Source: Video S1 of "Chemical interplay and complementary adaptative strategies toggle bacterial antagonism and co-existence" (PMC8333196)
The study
The authors grow Bacillus amyloliquefaciens FZB42 ("Bamy") and Pseudomonas chlororaphis PCL1606 ("Pcl") next to each other on agar, and use imaging, metabolite analysis, mutants and sequencing to study how the two species affect each other over several days.

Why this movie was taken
It is part of the basic description of the pairing, and both strains should be wild type. A small drop of each was spotted a few millimetres apart on King's B agar. By the layout of the matching figure, Bamy is left and Pcl right; the frames carry no strain labels. Imaging is transmitted light (DIC brightfield) on an inverted microscope, 4x objective, stitched mosaic, 28 °C, typically one image every 20 min. There is no fluorescent marker; grey level is not a specific reporter. The printed clock appears to be hours:minutes and runs to 136:40, although the caption says 120 h. The scale bar is unlabelled; the matching figure gives 2 mm. The file was matched to Video S1 by file order and duration.

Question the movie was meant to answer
How do the two colonies and their facing edges behave over time when grown side by side?

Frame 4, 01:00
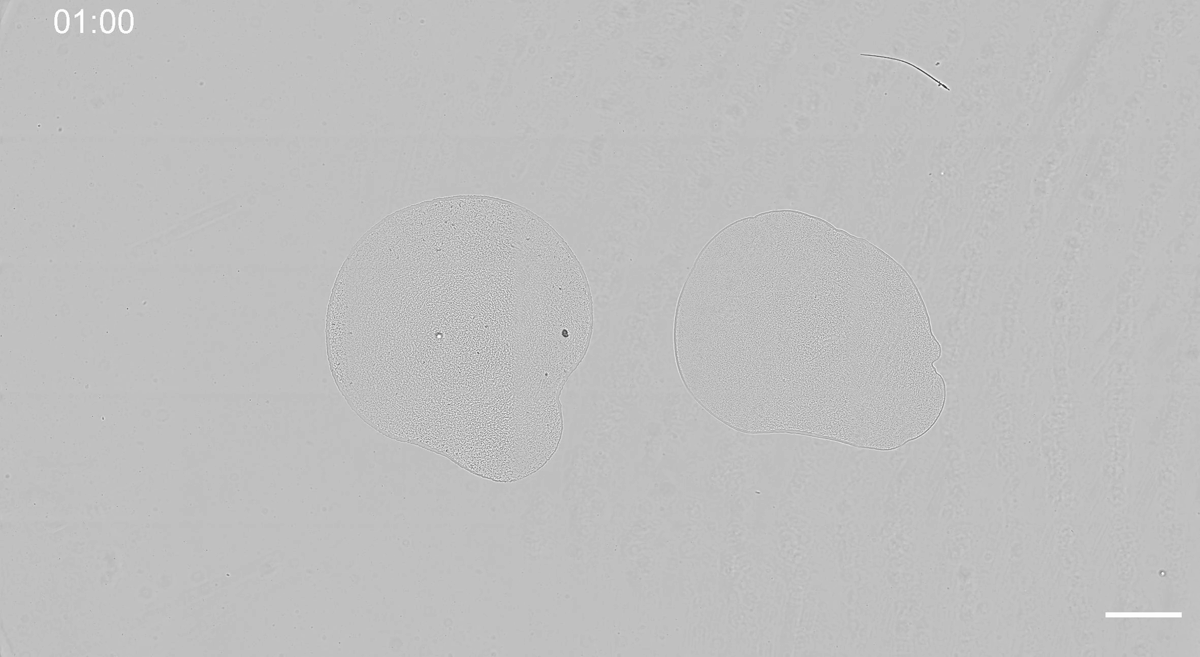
Two soil bacteria have just been placed within chemical reach of each other and have not yet built thick colonies. Bamy, presumably the left spot, is a Gram-positive, spore-forming bacterium. From other work, its cells divide, encase themselves in a matrix of exopolysaccharide and TasA fibres, and secrete lipopeptides and polyketides that can inhibit competitors. Pcl, presumably on the right, is a Gram-negative pseudomonad known to make antifungal compounds such as 2-hexyl-5-propyl resorcinol, along with its own matrix. King's B is low in available iron and favours pseudomonad siderophores, so competition for iron is possible.

Each colony should grow outward fastest where fresh nutrients remain. The experiment asks whether the facing edges advance, stall, merge or invade as nutrients fall and secretions cross the agar.

At one hour, both populations are still thin, translucent films that barely alter the transmitted light. Their smooth, lobed outlines probably record how the drops spread and dried, rather than growth. Bamy's film looks more coarsely granular, perhaps from clumped cells or uneven settling. About 2 mm of bare agar separates the two, if the bar is 2 mm, and neither facing edge differs clearly from its outer edge. Small molecules could diffuse across this gap within hours, but no response is visible yet.

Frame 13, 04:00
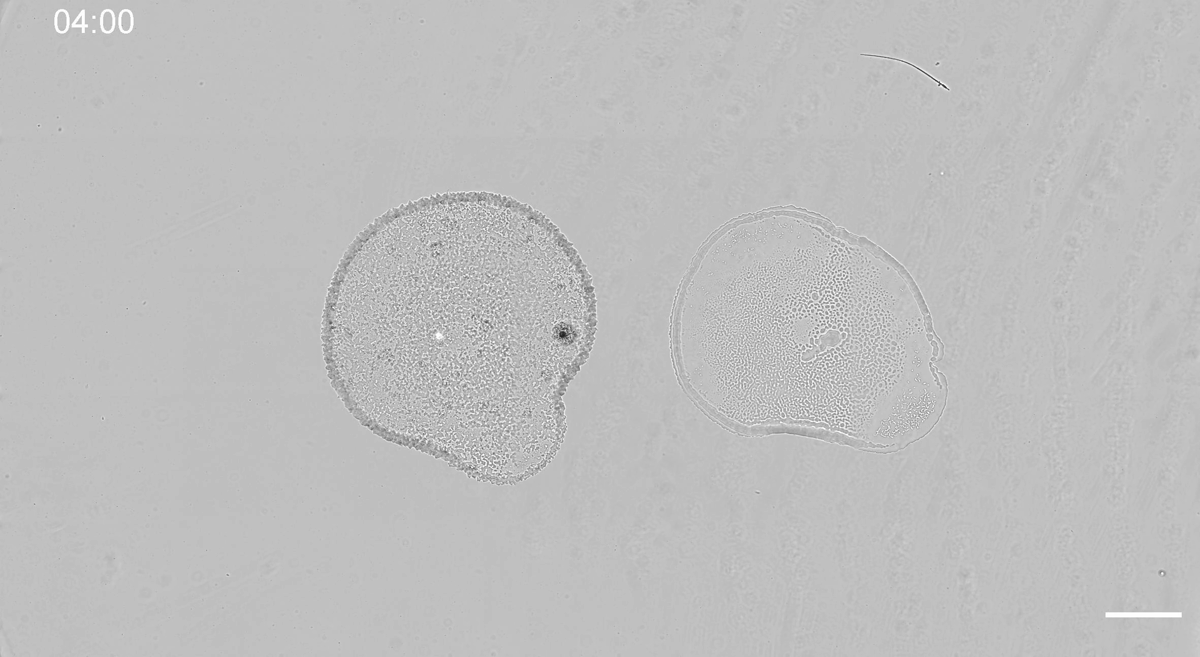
Both populations have left lag and are filling in their drop footprints by division, with little outward spread so far. Bamy changes first: from about 2 h its rim thickens into a dark, scalloped band. The drying drop probably left extra cells there, and edge cells also draw nutrients from the bare agar. The scallops suggest many small clonal groups pushing outward side by side. Inside, coarse clumps appear near the centre at about 3 h and fill most of the colony by 4 h. This probably marks microcolonies meeting and piling into layers, although loss of the residual liquid film could help explain such a rapid spread. One dense clump near the facing edge has grown a halo of cells.

Pcl remains more translucent, with a thin, smooth rim and fine interior dimpling, suggesting a thinner or more even layer; contrast alone cannot rank growth rates. Bamy's band forms on both facing and outer sides and the gap barely narrows, so there is no clear response to the neighbour yet.

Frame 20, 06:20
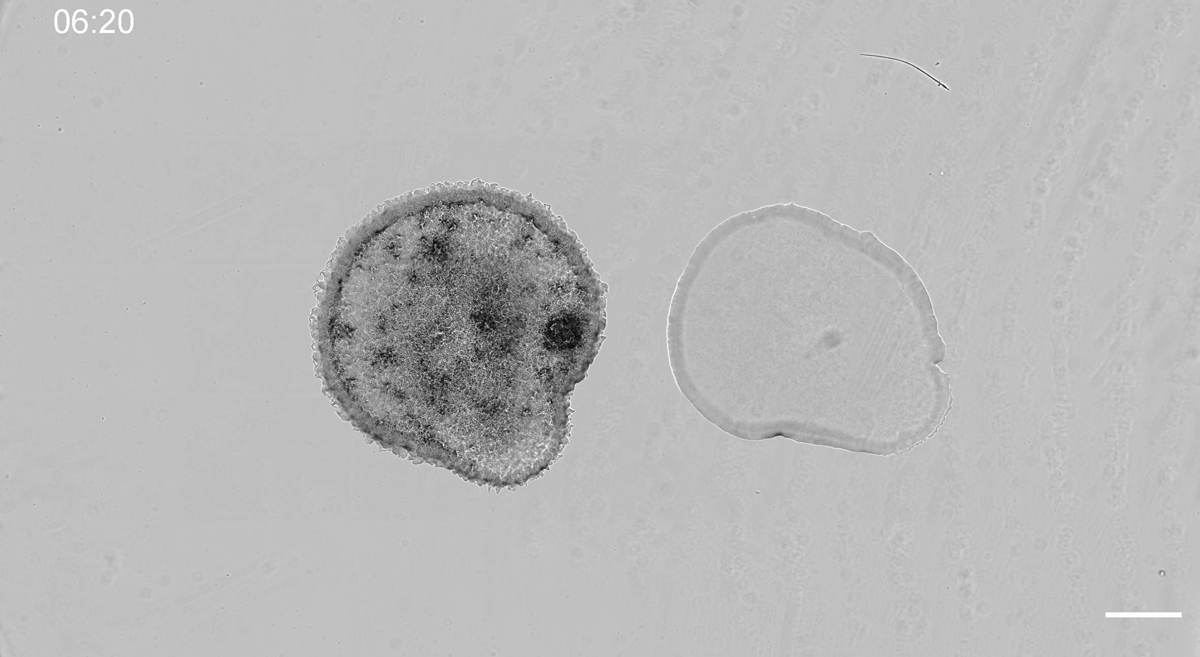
Bamy has gone from filling its drop footprint to growing both upward and outward. Dark patches spread through its interior and the dense clump near the facing edge roughly doubles in width, as expected if the microcolonies are stacking into uneven, multilayered, light-scattering masses. Matrix may add to the opacity, but this contrast cannot separate it from cells. Bamy also pushes a ragged fringe about 0.2 to 0.3 mm past its former rim. In related *Bacillus*, daughter cells stay linked in chains that buckle and bundle as they grow, which could explain the teeth; sliding helped by surfactin is another possibility.

Pcl's fine dimpling fades into an even layer and its rim broadens, probably as its small groups merge into a confluent lawn. Its outline hardly advances, so the gap narrows to about 1.6 mm mainly through Bamy's growth. Bamy spreads similarly on its facing and outer sides, giving no sign yet of attraction or inhibition.

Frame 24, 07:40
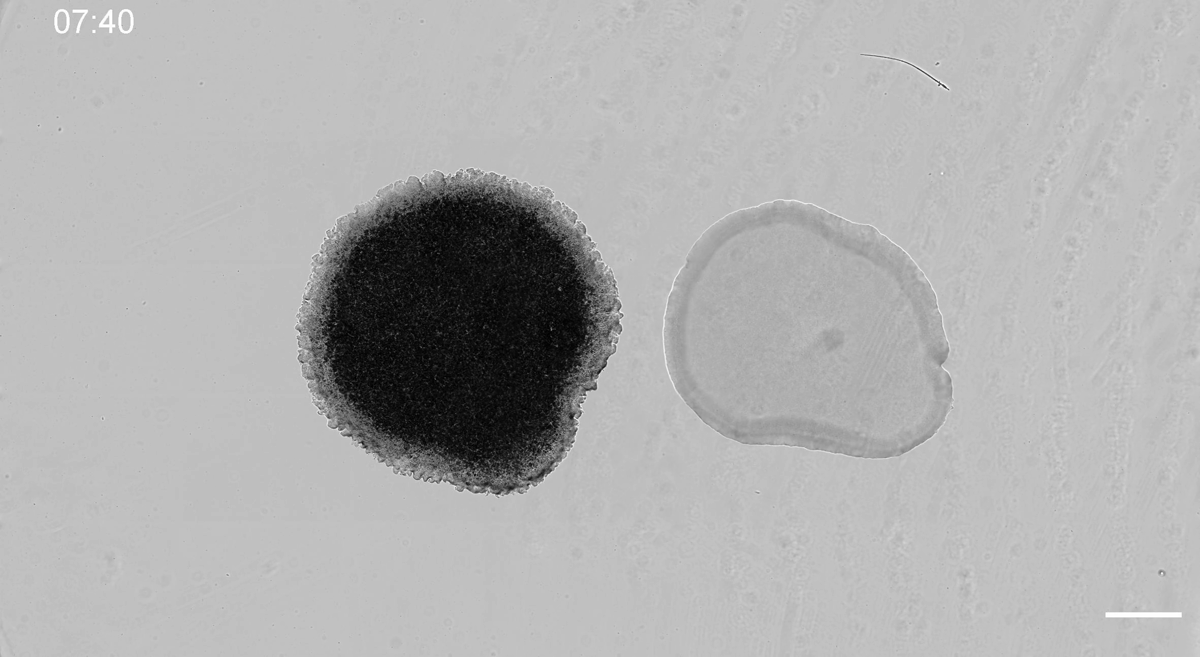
Bamy has piled up across its whole original drop footprint while a thinner ring of growth carries the colony onto fresh agar. The interior darkens from the scattered dense patches and centre outward. These patches merge by about 07:00, and the paler lower lobe closes last, by 07:40. Because transmitted light falls steeply as scattering layers are added, one or two further doublings could probably produce so abrupt a change. Matrix or a rougher, chain-filled surface may contribute.

The still-translucent margin is probably younger and thinner, with the best nutrient supply. Its front advances about 0.4 mm on both facing and outer sides, and its fine teeth broaden into rounded lobes, perhaps as neighbouring chain bundles merge.

Pcl remains a smooth, translucent layer, its edge creeping out by roughly 0.1 mm or less. The gap shrinks to about 1.1 mm, mostly through Bamy's spread. Neither facing edge yet shows slowing or directed growth, so any exchanged compounds have no visible effect on expansion.

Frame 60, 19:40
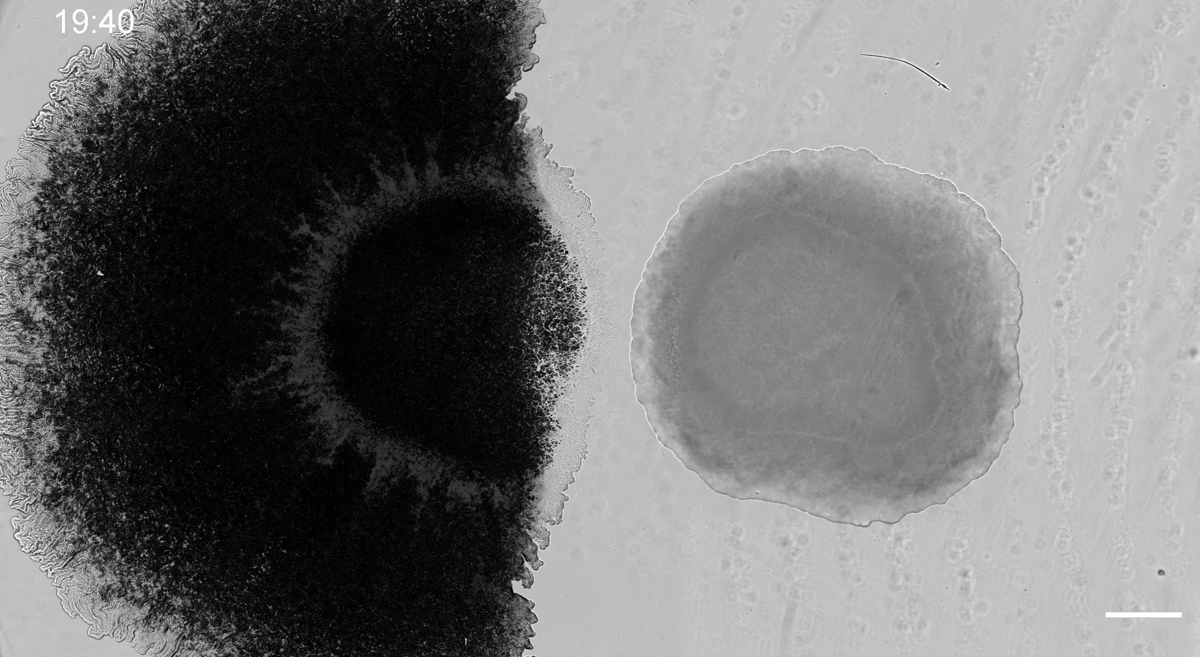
The interaction has now become visible: Bamy stops advancing toward Pcl while racing away from it. By 09:40 its facing edge has stalled, yet its outer front covers about 7.6 mm by 19:40, peaking near 0.75 mm/h. That speed and the lobed, folded film probably reflect surfactin-assisted sliding by a thin layer of cells, which then multiply behind the front.

The facing fringe pales by 11:40 and its outermost outline has nearly faded by 19:40. Mottled clearings enter the opaque edge behind it from about 13:40 to 15:00 and reach roughly 1 mm inward by 19:40. This suggests that cells are thinning, dispersing or lysing, beyond what nutrient shortage alone would readily explain. Farther along its flanks, Bamy meets a nearly straight limit without touching Pcl, as expected from a diffusible inhibitor or depleted zone that keeps spreading. Pcl's antimicrobials or iron-binding siderophores are candidates.

Pcl thickens and expands, but by roughly 0.9 mm toward Bamy versus 1.8 mm on its far side, consistent with shared nutrient depletion or reciprocal inhibition. It is still about 1.1 mm from Bamy's dense edge, but less than half that from the faint remains of the fringe.

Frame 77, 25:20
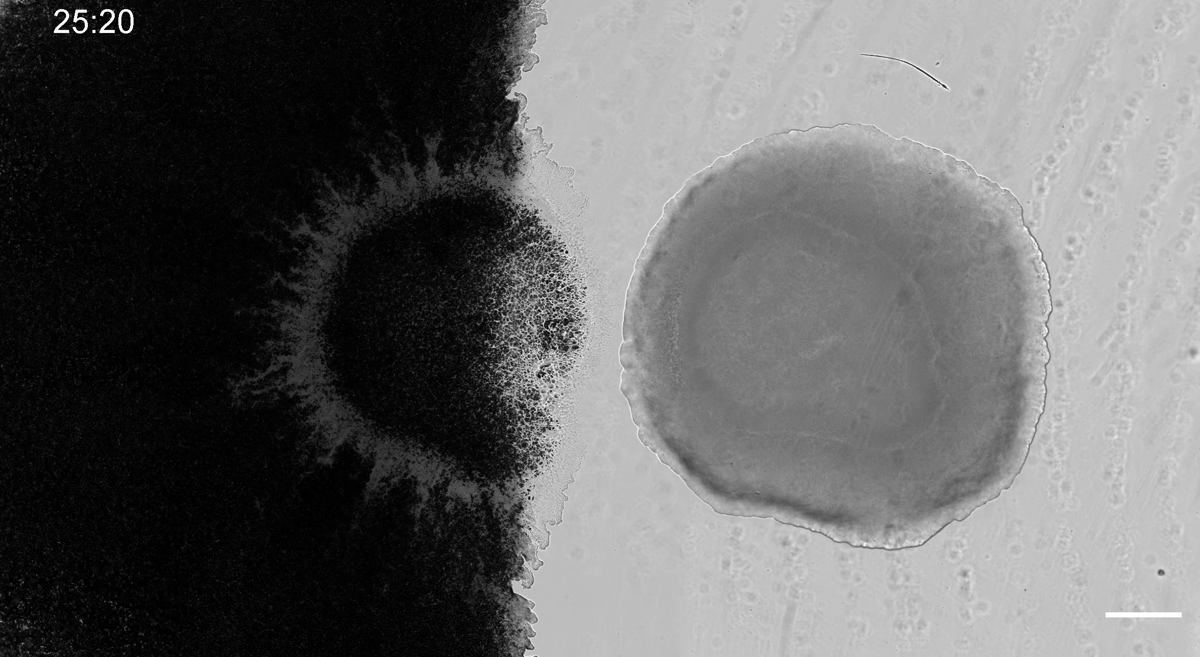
Bamy now behaves as two populations: cells away from Pcl keep multiplying, while those nearest it lose biomass or change state. The outer film leaves view by about 22 h, and the translucent growth behind it turns opaque within hours, as expected if sliding cells multiply and stack. The paler ring around the original colony stays thin, perhaps because growth on both sides drained its nutrients.

On the facing side, mottled clearing eats steadily back about 1.1 mm farther into the old colony, roughly 0.2 mm/h, grading away from Pcl. This fits a factor penetrating from Pcl's side. Lysis, matrix breakdown or sporulation, with release of spores from mother cells, could each lower scattering; this contrast cannot separate them. The dense clump near the edge clears least, perhaps shielded by its thickness.

Pcl gains only 0.2 to 0.35 mm toward Bamy versus 0.7 mm on its far side, so its restraint deepens too. Bamy's dense remnants are still 0.9 to 1 mm away and began clearing before the colonies met. Along the narrowest stretch, however, Pcl's rim has drawn level with the place where Bamy's faint fringe once ended, so strict non-contact now holds for the dense colony rather than for its thin residue.

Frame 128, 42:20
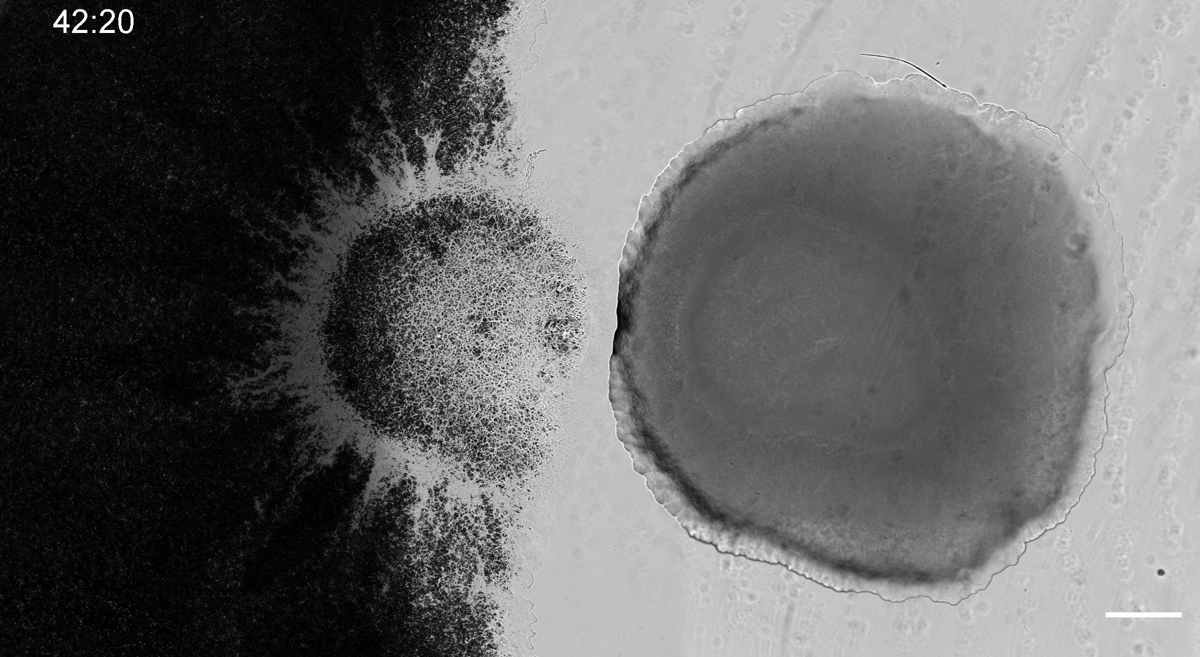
Pcl's effect, if it is the cause, now reaches almost through Bamy's founding colony. Clearing crosses about another 3 mm fairly steadily, at 0.16 to 0.18 mm/h, leaving dense islands separated by pale channels and a darker rim on the far side. From about 28 to 33 h it also erodes the younger Bamy growth on both flanks, so ageing alone is a poor explanation, while distant growth stays opaque. An inhibitor accumulating in the agar would fit, with nutrient or iron depletion possibly contributing. The surviving islands could be thicker or matrix-protected cells, or spores; lysis and sporulation remain indistinguishable here.

From about 40 h a second, sharper change starts at Bamy's facing edge and begins to move inward, behind the first. It pales the islands further, so clearing may proceed in two steps.

Pcl keeps growing and becomes more opaque, probably by stacking more cells. It advances about 2 mm on its far side but only 0.3 mm toward Bamy. Its nearest edge flattens and darkens from about 31 h, perhaps as cells pile up where spreading is restrained. Bamy's dense remnants lie 0.6 to 0.8 mm away, but the ground between holds a thin Bamy residue that runs almost to Pcl's rim. Pcl has therefore covered at most the outer few tenths of a millimetre of Bamy's former fringe.

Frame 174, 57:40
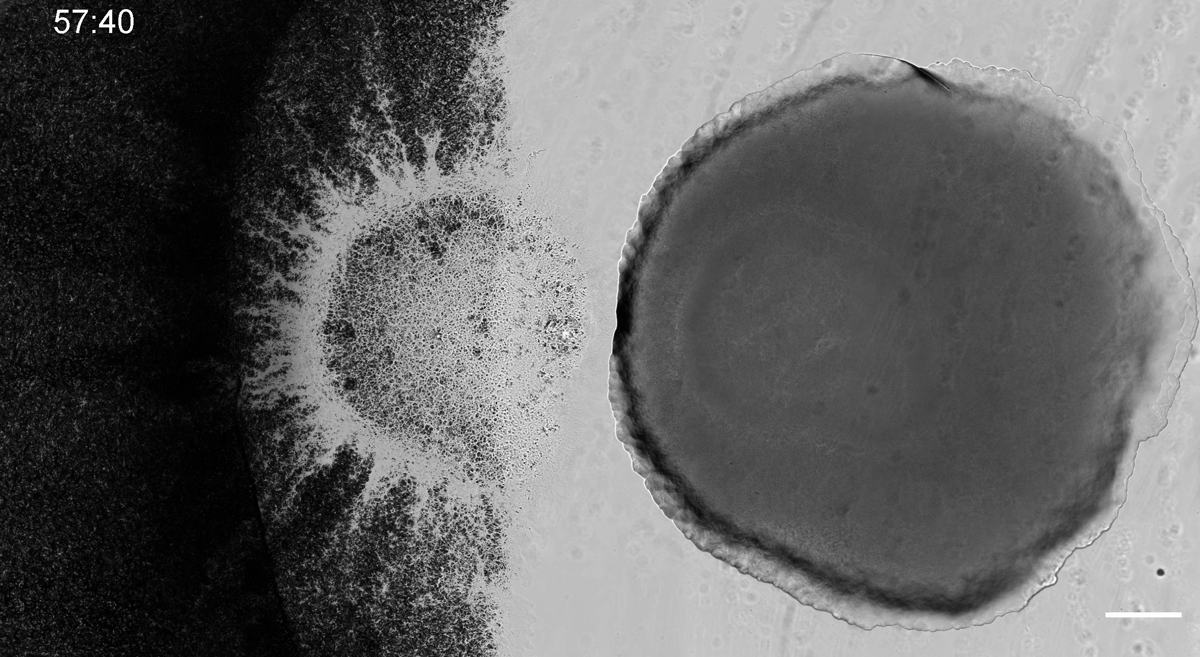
Pcl's apparent effect now extends another 3 to 4 mm and stops spreading only about 10 mm from Pcl. The first clearing passes through the far rim of Bamy's founding colony at about 50 h and turns the thin ring around it almost transparent. By 57:40 it has mottled the younger growth well beyond, reaching the new boundary in places; pale channels widen between its tongues. Scattered dense clumps persist, so thickness, matrix or sporulation may still protect some cells.

That boundary appears from about 50:40 to 52:40 as a smooth arc curving around Pcl's side, with darker Bamy beyond it. It could mark a threshold of a diffusible factor, or the edge of a thickening or lifting Bamy film; it is not firm evidence of a defence.

A second, crisp front follows through the ground already cleared. It advances nearly 2 mm, about 0.12 mm/h, and dense clumps fade further behind it. Its smooth movement suggests another threshold spreading from Pcl's side, such as a later stage of lysis or matrix loss, though a change in surface liquid could also alter contrast.

Pcl gains nearly 2 mm on its far side but essentially nothing toward Bamy, while its body and rim grow denser. Its facing rim stays beside Bamy's thin residue and does not visibly enter the cleared colony.

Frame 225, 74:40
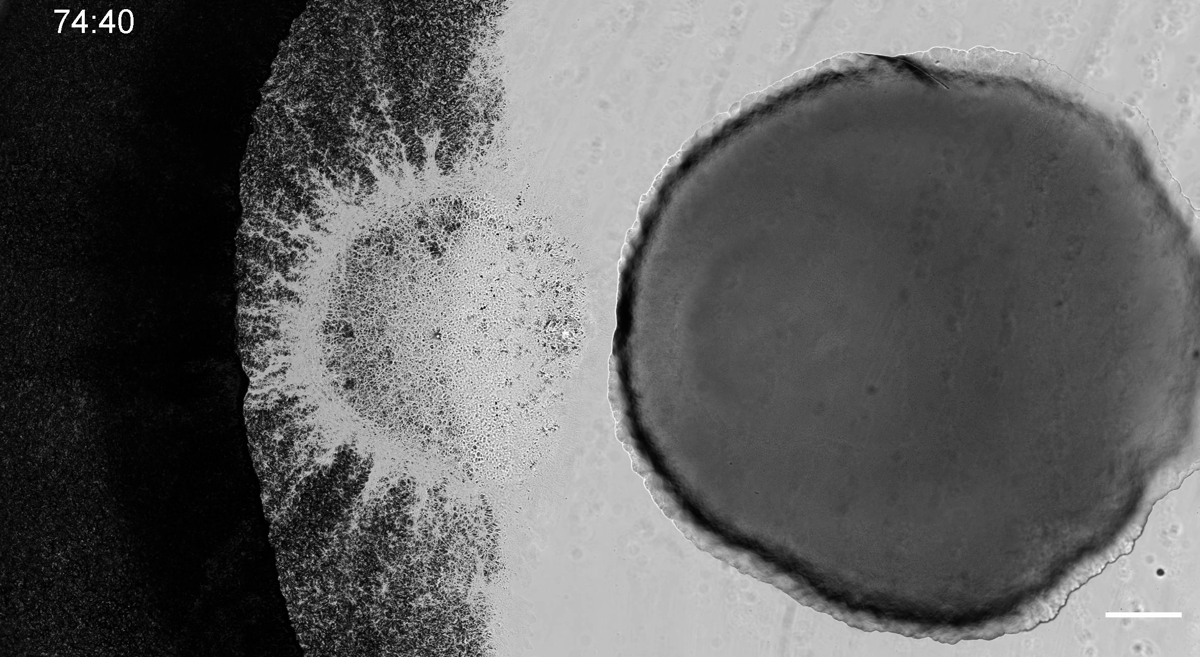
Bamy's surviving population now stands apart from its damaged zone. The arc about 10 mm from Pcl hardens into a crisp, finely scalloped boundary. Bamy just beyond it becomes almost completely opaque, in a band that widens away from Pcl from about 1 to 2 mm. Because this edge holds its place and gains fine lobes over many hours, a shadow is unlikely; a real edge of a thickened or overlying Bamy layer fits better. Cells there are probably stacking and secreting matrix where inhibitor falls below a tolerable level or nutrients remain. In related *B. subtilis*, matrix keeps Pcl from infiltrating the colony (PMC6478825), but no matrix is labelled here.

Inside the arc, the first clearing finishes: by about 67 h even the flanks are mottled right up to the arc. The second, crisp front keeps sweeping away from Pcl through the founding colony, about 1.3 mm in this interval, slowing to under 0.1 mm/h. It bends into an arc around Pcl, as expected of something spreading from that side, and leaves few dense clumps behind it.

Pcl still invests in growth away from Bamy. Its thin far margin leaves view by about 66 h, and a denser layer follows, filling the translucent lobe. Its facing rim stays put, so it has not visibly colonised the cleared ground.

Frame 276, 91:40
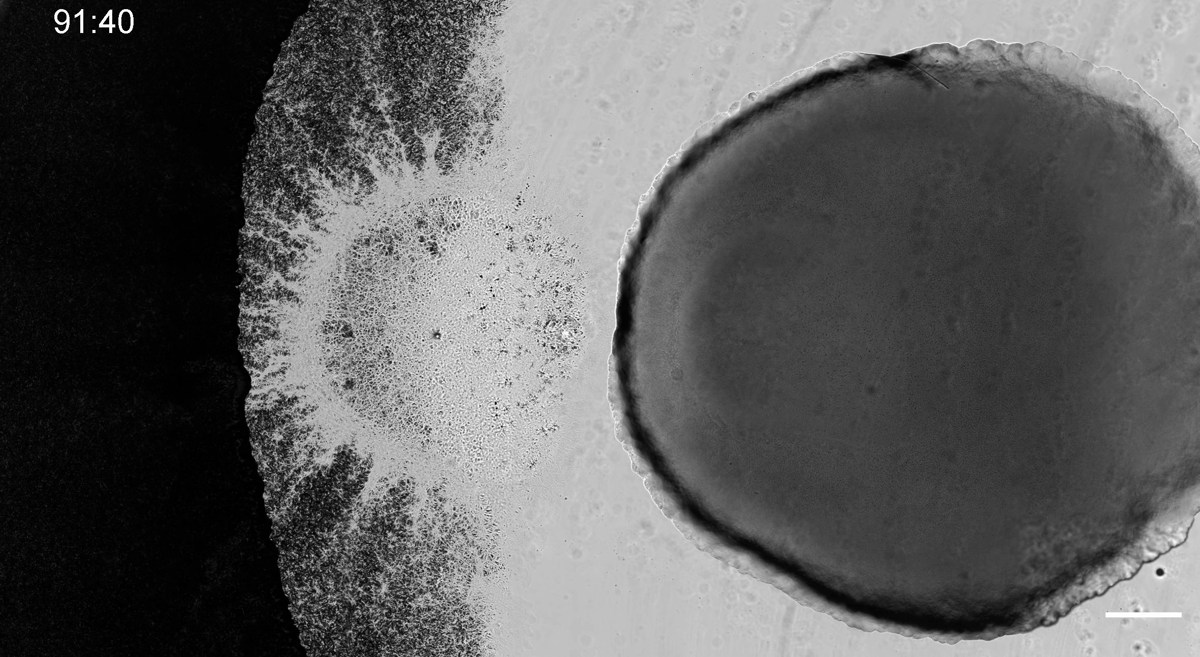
The two populations approach a stalemate, but Bamy's cleared zone is still changing and isolated spots begin to grow. Bamy beyond the arc finishes becoming opaque: its more distant film, still faintly translucent at 74:40, blocks nearly all light by about 80 h, probably through further stacking of cells and matrix. The arc shifts by less than 0.1 mm along most of its length. A lower supply of inhibitor, its dilution with distance, or resistant Bamy beyond the edge could each explain this.

Inside the arc, the second front crosses about another 0.8 mm of the founding colony at roughly 0.05 mm/h, and from about 85 h a matching front enters one flank. Dense remnants fade behind it, so the damage is still progressing. They could be spores, protected dormant cells or dead residue. One exception is a speck just inside the arc that darkens from about 90 h, too small here to separate regrowth from residue.

Pcl thickens gradually through its centre and far side, while its thin, scalloped margin advances roughly 0.5 to 1 mm on the outer flanks. The facing rim remains fixed and the layer just behind it stays paler, consistent with local starvation or reciprocal inhibition. Against that restraint, a small spot starts in the thin flank fringe by about 85 h and another behind the facing rim by about 88 h, perhaps the first local escapes.

